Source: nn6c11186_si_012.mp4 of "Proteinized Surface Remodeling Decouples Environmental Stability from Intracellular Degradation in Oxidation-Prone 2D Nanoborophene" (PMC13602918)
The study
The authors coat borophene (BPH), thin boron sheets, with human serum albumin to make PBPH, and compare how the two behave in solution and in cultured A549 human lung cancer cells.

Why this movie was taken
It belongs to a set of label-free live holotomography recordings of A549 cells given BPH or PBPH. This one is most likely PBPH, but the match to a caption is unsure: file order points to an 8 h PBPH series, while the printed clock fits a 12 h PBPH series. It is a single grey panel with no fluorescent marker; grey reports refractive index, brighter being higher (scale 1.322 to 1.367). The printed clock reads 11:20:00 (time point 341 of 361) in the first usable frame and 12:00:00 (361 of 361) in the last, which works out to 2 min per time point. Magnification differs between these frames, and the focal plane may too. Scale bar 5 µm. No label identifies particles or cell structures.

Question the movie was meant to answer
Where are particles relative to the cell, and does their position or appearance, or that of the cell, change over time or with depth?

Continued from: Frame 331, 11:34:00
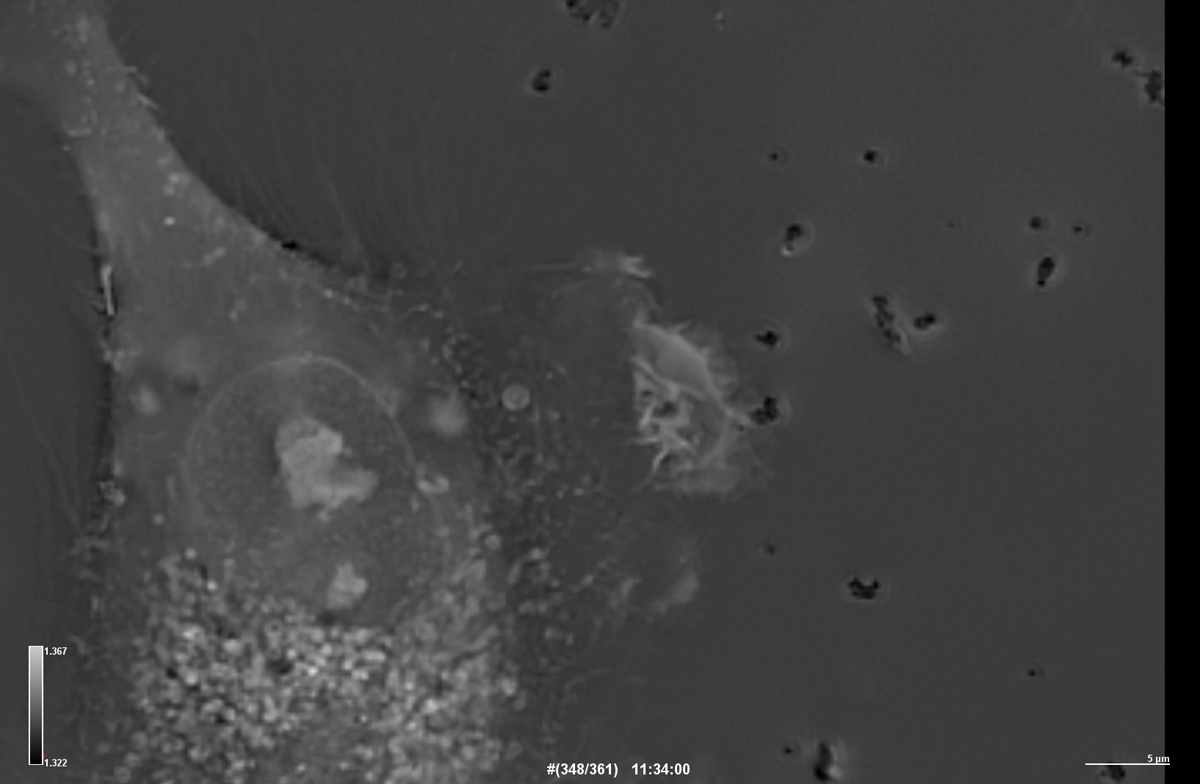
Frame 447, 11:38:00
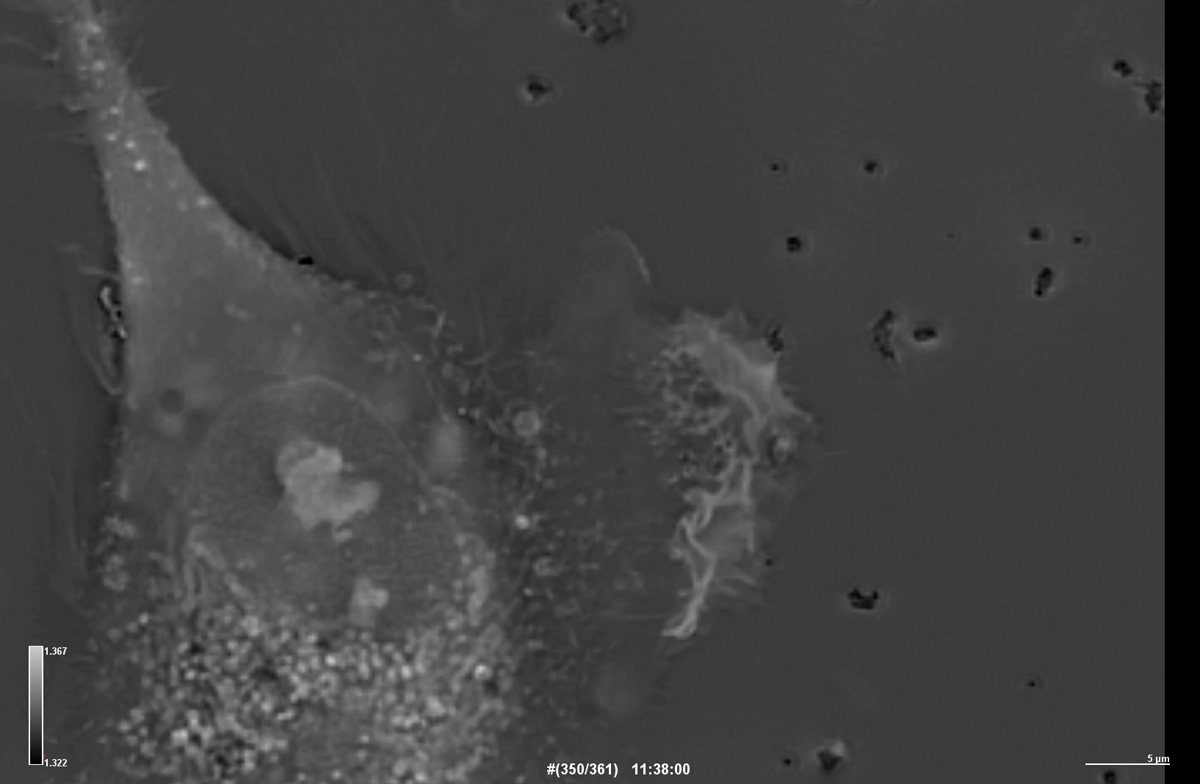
The cell has spread its ruffle over the joined pair of clumps and reached a third one, the strongest candidate for capture so far. By 11:36 the pair lies against the sheet's rim, about 1.5 µm outward and along the margin from its 11:34 position. By 11:38 the edge has passed it without shifting it further, and a paler, rimmed body now sits at its place within the sheet, while the third clump, farther along the margin, touches the border. The membrane could be folding over the pair, as in macropinocytosis or phagocytosis-like wrapping, but a sheet sliding above or below it would look similar. Nothing is being hauled inward yet.

The active zone also lengthened from about 11 to 20 µm as a folded ridge rose along the margin, probably through spreading actin polymerisation. Lower sections show round, low-index pockets inside the ruffle, two of about 1 µm at 11:34 and one of 1.6 µm at 11:38. In macrophages, fluid-filled macropinosomes form at the base and sides of ruffles (PMC8355319), so these could be nascent ones, or merely gaps between folds; none holds a visible clump.

The older rimmed body behind the margin persists unfused, and the nucleus stays intact. Closed internalisation remains unproven.

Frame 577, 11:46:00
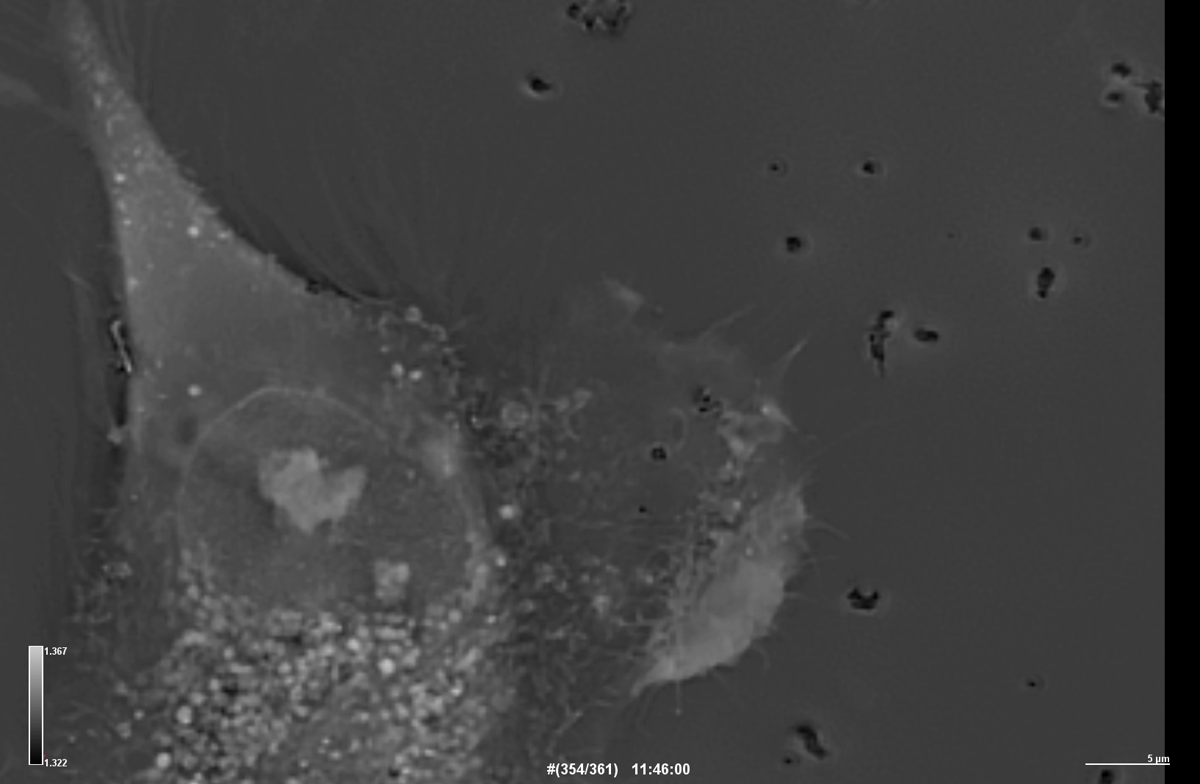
The cell is now carrying clumps inward, the clearest particle transport so far. While distant single clumps stay put, the lower clump, probably what remains of the overlapped pair, is about 5 µm nearer the cell body by 11:40 (about 2.4 µm/min), then slows, for 7 µm in all. The upper clump, the third one reached, follows by about 5.5 µm and slows more gradually, from about 1 to 0.6 µm/min. They probably ride actin retrograde flow: beads stuck to the outside of fibroblast lamellipodia move with actin at about 2.8 µm/min (PMC5299216), so surface attachment would suffice, although macropinosomes remain possible.

The ruffle beside them collapses into thin spikes, while farther along the margin its folds fill in as a broad, smooth, higher-index lobe by 11:42, probably thickened lamella. An oval ring about 1.6 by 2.3 µm at 11:42 lies close to the round pocket of 11:38 and could be a macropinosome, but it encloses no clump. A small particle outside the margin is overrun, and a similar dark spot appears behind the margin by 11:42, either that particle or a fragment of the lower clump.

The clumps remain about 11 to 15 µm from the intact nucleus and have not reached the granules, so position alone cannot prove internalisation.

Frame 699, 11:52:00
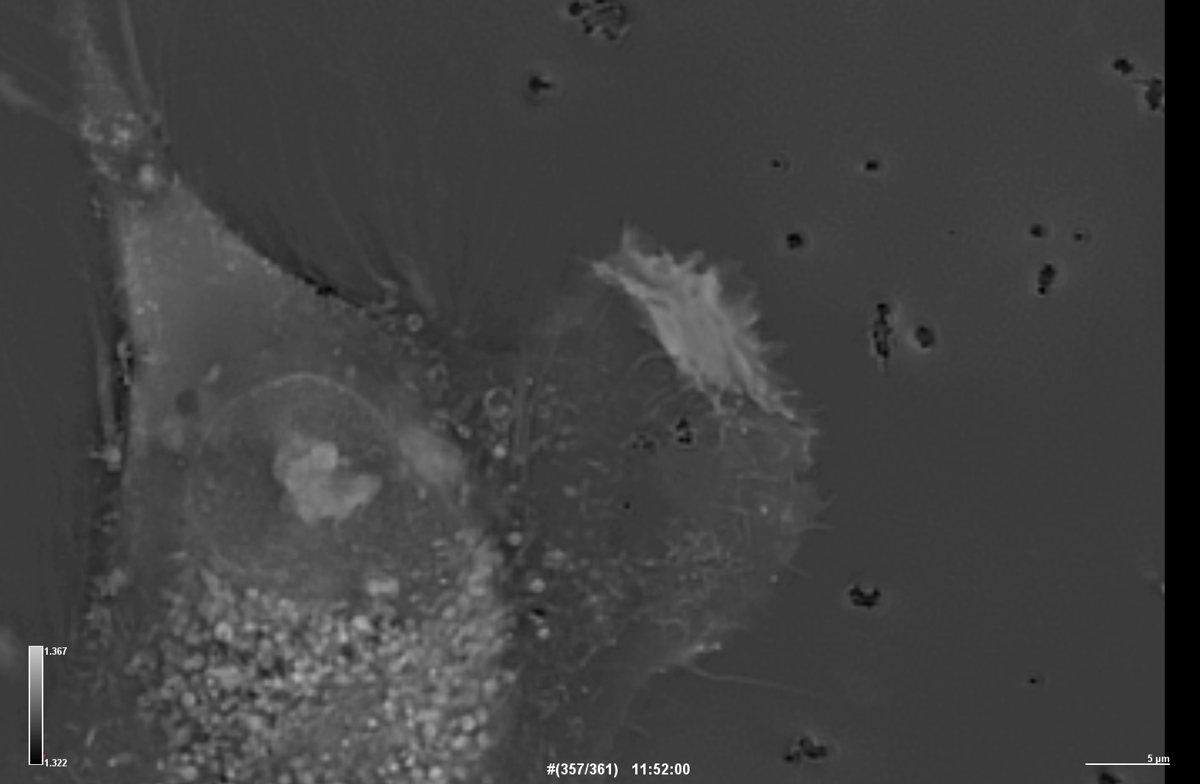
The cell shifts its ruffling again, now to the stretch of margin beyond the captured clumps. The thick lobe farther along thins from 11:50 and is a flat, fringed sheet by 11:52, while a few spikes at 11:48 grow into a ribbed fan about 16 µm long. Protrusive actin assembly probably relocates along the edge, perhaps with local Rac activity.

Behind it, transport slows and the clumps converge: the upper one moves about 2 µm away from the new ruffle, and the lower one and the small dark spot each move only about 1 µm toward the nucleus. These rates, roughly 0.15 to 0.4 µm/min, fit the slow actin flow measured behind lamellipodia in other cells (PMC2535565), with no clear sign of fast microtubule transport. The lower clump fades, probably because it lies at a different depth.

By 11:50 a separate dark-cored body, under 1 µm wide, appears close beside the granule mass. It is about as dark as the captured clumps and much darker than the large vacuole seen earlier, so it could be a particle taken up before, though its arrival was not seen and it could lie above or below the cell.

At 11:48 a long filament also nearly reached the extracellular chain-like clump, but had gone by 11:50 without pulling it in. The captured clumps remain outside the granule mass, and closed uptake is still unproven.

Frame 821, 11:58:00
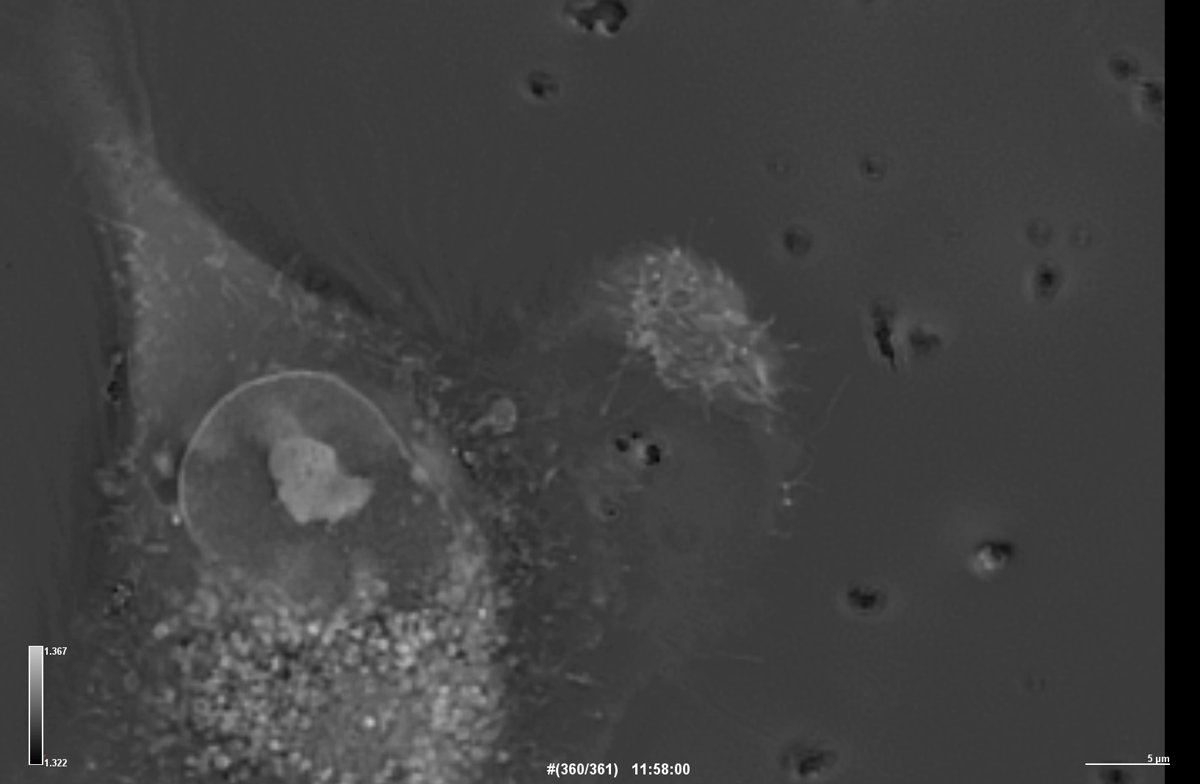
The cell keeps carrying both captured clumps slowly inward, and they now appear to lie high in or on the lamella. Against stationary outside clumps, they move about 1 to 2 µm toward the nucleus and the small dark spot about 1 µm, consistent with slow actin flow behind the ruffle. In the higher section at 11:54, they stay sharp as the nuclear rim comes into focus, while the thin margin fades and many substrate clumps blur. That supports the earlier depth explanation for the fading clump and makes trapping beneath the cell less likely. They could be on the dorsal surface or inside macropinosomes; over 10 µm from the nucleus, they give no proof of closed uptake.

The dark-cored body beside the granule mass lies about 2 µm closer by 11:54, against its edge, and is not seen at 11:56, through movement or focus. If it is a particle, it is the nearest one to the perinuclear organelles.

The ruffle curls into cup-like folds at 11:54, looks smooth and filled at 11:56, then becomes short spikes by 11:58. Actin turnover probably drives this, though depth contributes, and no cup encloses a clump. A new particle outside at 11:58 has probably drifted into this section. The nucleus remains intact.

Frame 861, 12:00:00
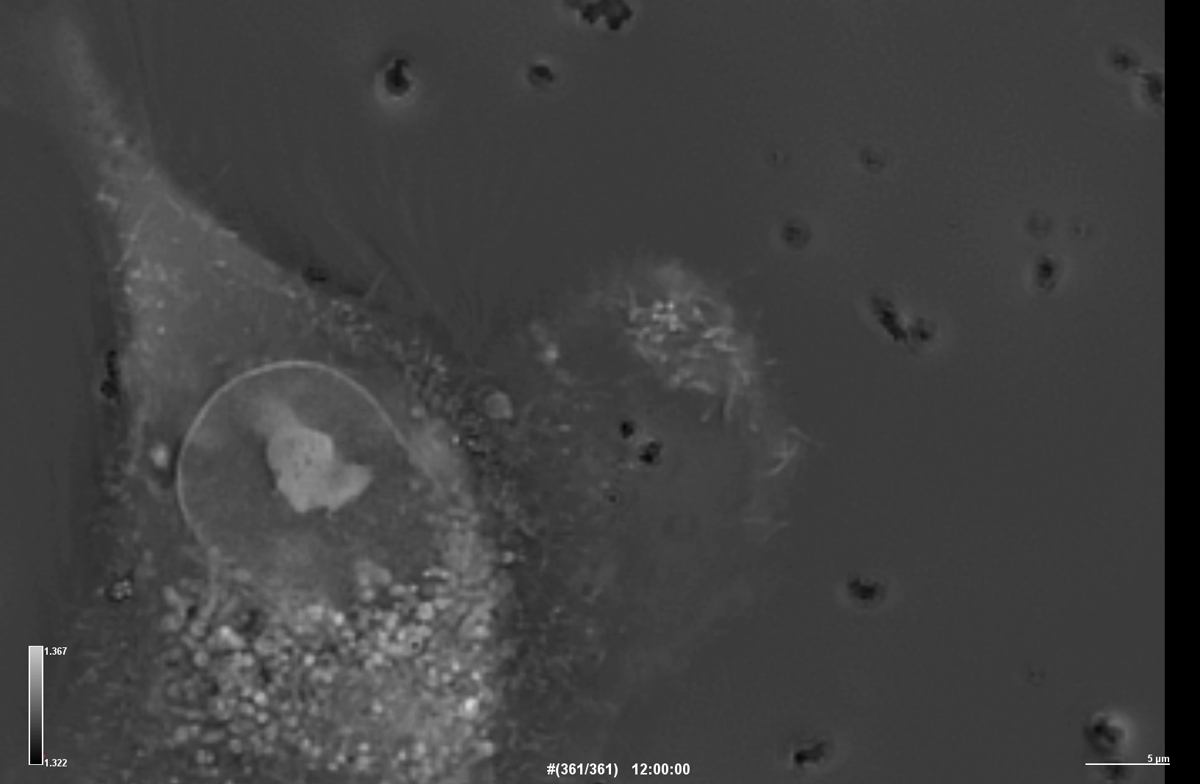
The cell nearly stops drawing the captured clumps inward in this last interval. Against stationary outside clumps, both move half a micrometre or less, in diverging directions that open a gap between them, and the small dark spot shifts by a similarly small amount. This fits weak actin flow once the ruffle subsides: its dense spikes thin to a smaller cluster within a smoother, fainter sheet, though depth could contribute. Their separation argues against a single rigid aggregate or one tight vesicle, but not against separate macropinosomes or surface attachment.

The rimmed body between nucleus and ruffle loses its long tail but keeps a dense interior, perhaps by retracting a tubule or through focus. Granules beside the nucleus look better resolved, but no outside-type clump is recognisable there in this section.

The particle new outside at 11:58 is gone and others appear, so some material still drifts freely. At 12 h, the intact nucleus and active margin argue against overt death; the movie supports capture and inward transport, not proven internalisation.

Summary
The movie follows one A549 cell over the last 40 minutes of a 12 h recording. An intact interphase nucleus with a large lobed nucleolus sits beside a dense mass of granules. A thin, actively ruffling lamella spreads to one side. From 11:20 to 11:26 the margin remodels while the nearest clumps lie 2 to 3 µm outside it; several steps within 11:26 only move or magnify the view.

By 11:34 a ruffle has turned toward the nearest two clumps, advanced about 4 µm, and one has joined the other. By 11:38 its sheet overlaps this pair and touches a third clump. The pair's probable remnant and the third clump then travel about 7 and 5.5 µm toward the cell body by 11:46, while most distant clumps hold their positions. The likely mechanism is Rac/Arp2/3-driven protrusion, then coupling to retrograde actin flow, though no actin marker confirms this. Ruffling shifts along the margin by 11:52. Transport slows, then nearly stops by 12:00, leaving the clumps on or in the lamella, more than 10 µm from the nucleus, with the nucleus still intact.

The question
The movie answers this partly. Position over time is clear: the clumps lie outside at 11:26, are overlapped or touched by the sheet at 11:38, and lie within the cell's outline at 11:46 and 12:00, while many others remain outside. Depth is answered less well, since the focal plane changes without a label; clumps that stay sharp near the nuclear plane at 11:54 favour a high position on or in the lamella over trapping beneath it. No outside-type clump is recognisable inside the nucleus, but a dark-cored body about as dark as the clumps lies against the granule mass from 11:50 to 11:54, and finer particles could be hidden there. A companion recording of what appears to be the same cell, at the same clock times but higher planes, shows more dark clumps and a rod-like object around the top of the nuclear region, so these sections miss some cell-associated material. Its listed caption supports the 12 h PBPH match without proving it. Closed internalisation and particle identity are not established. The cell changes mainly at its margin, without overt signs of death.

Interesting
1. The lower clump has two phases: roughly 5 µm in about two minutes by 11:40, then 0.4 µm/min or less. The upper one slows more gradually. This could mark passage from fast flow under the ruffle to the slower lamella, as measured in other cells (PMC2535565). I am confident in the slowing, less so in the cause, and the lower clump's identity across the fast step is inferred. Labelled actin with low-dose cytochalasin D or blebbistatin, and nocodazole separately, would test it.

2. The active ruffle moves along the margin, facing the clumps at 11:34 to 11:38 and lying beyond them by 11:52. Particle contact might steer it, but ruffles also occurred before contact, so spontaneous relocation is at least as likely. A Rac biosensor with inert beads and particle-free controls would help.

3. The ruffle contains round low-index pockets of about 1 to 1.6 µm at 11:34 and 11:38, and an oval ring at 11:42, all without a visible clump. They may be macropinosomes taking in fluid while the clumps travel separately. A 1.6 µm rimmed body, present from 11:22 to 12:00, differs: its interior has a higher index than its surroundings, so it is more likely a dense organelle; my confidence in either identity is low. Dextran pulse-chase with Rab5, LAMP1 and mitochondrial markers would separate them, and a membrane-impermeant dye could test whether the clumps are enclosed.

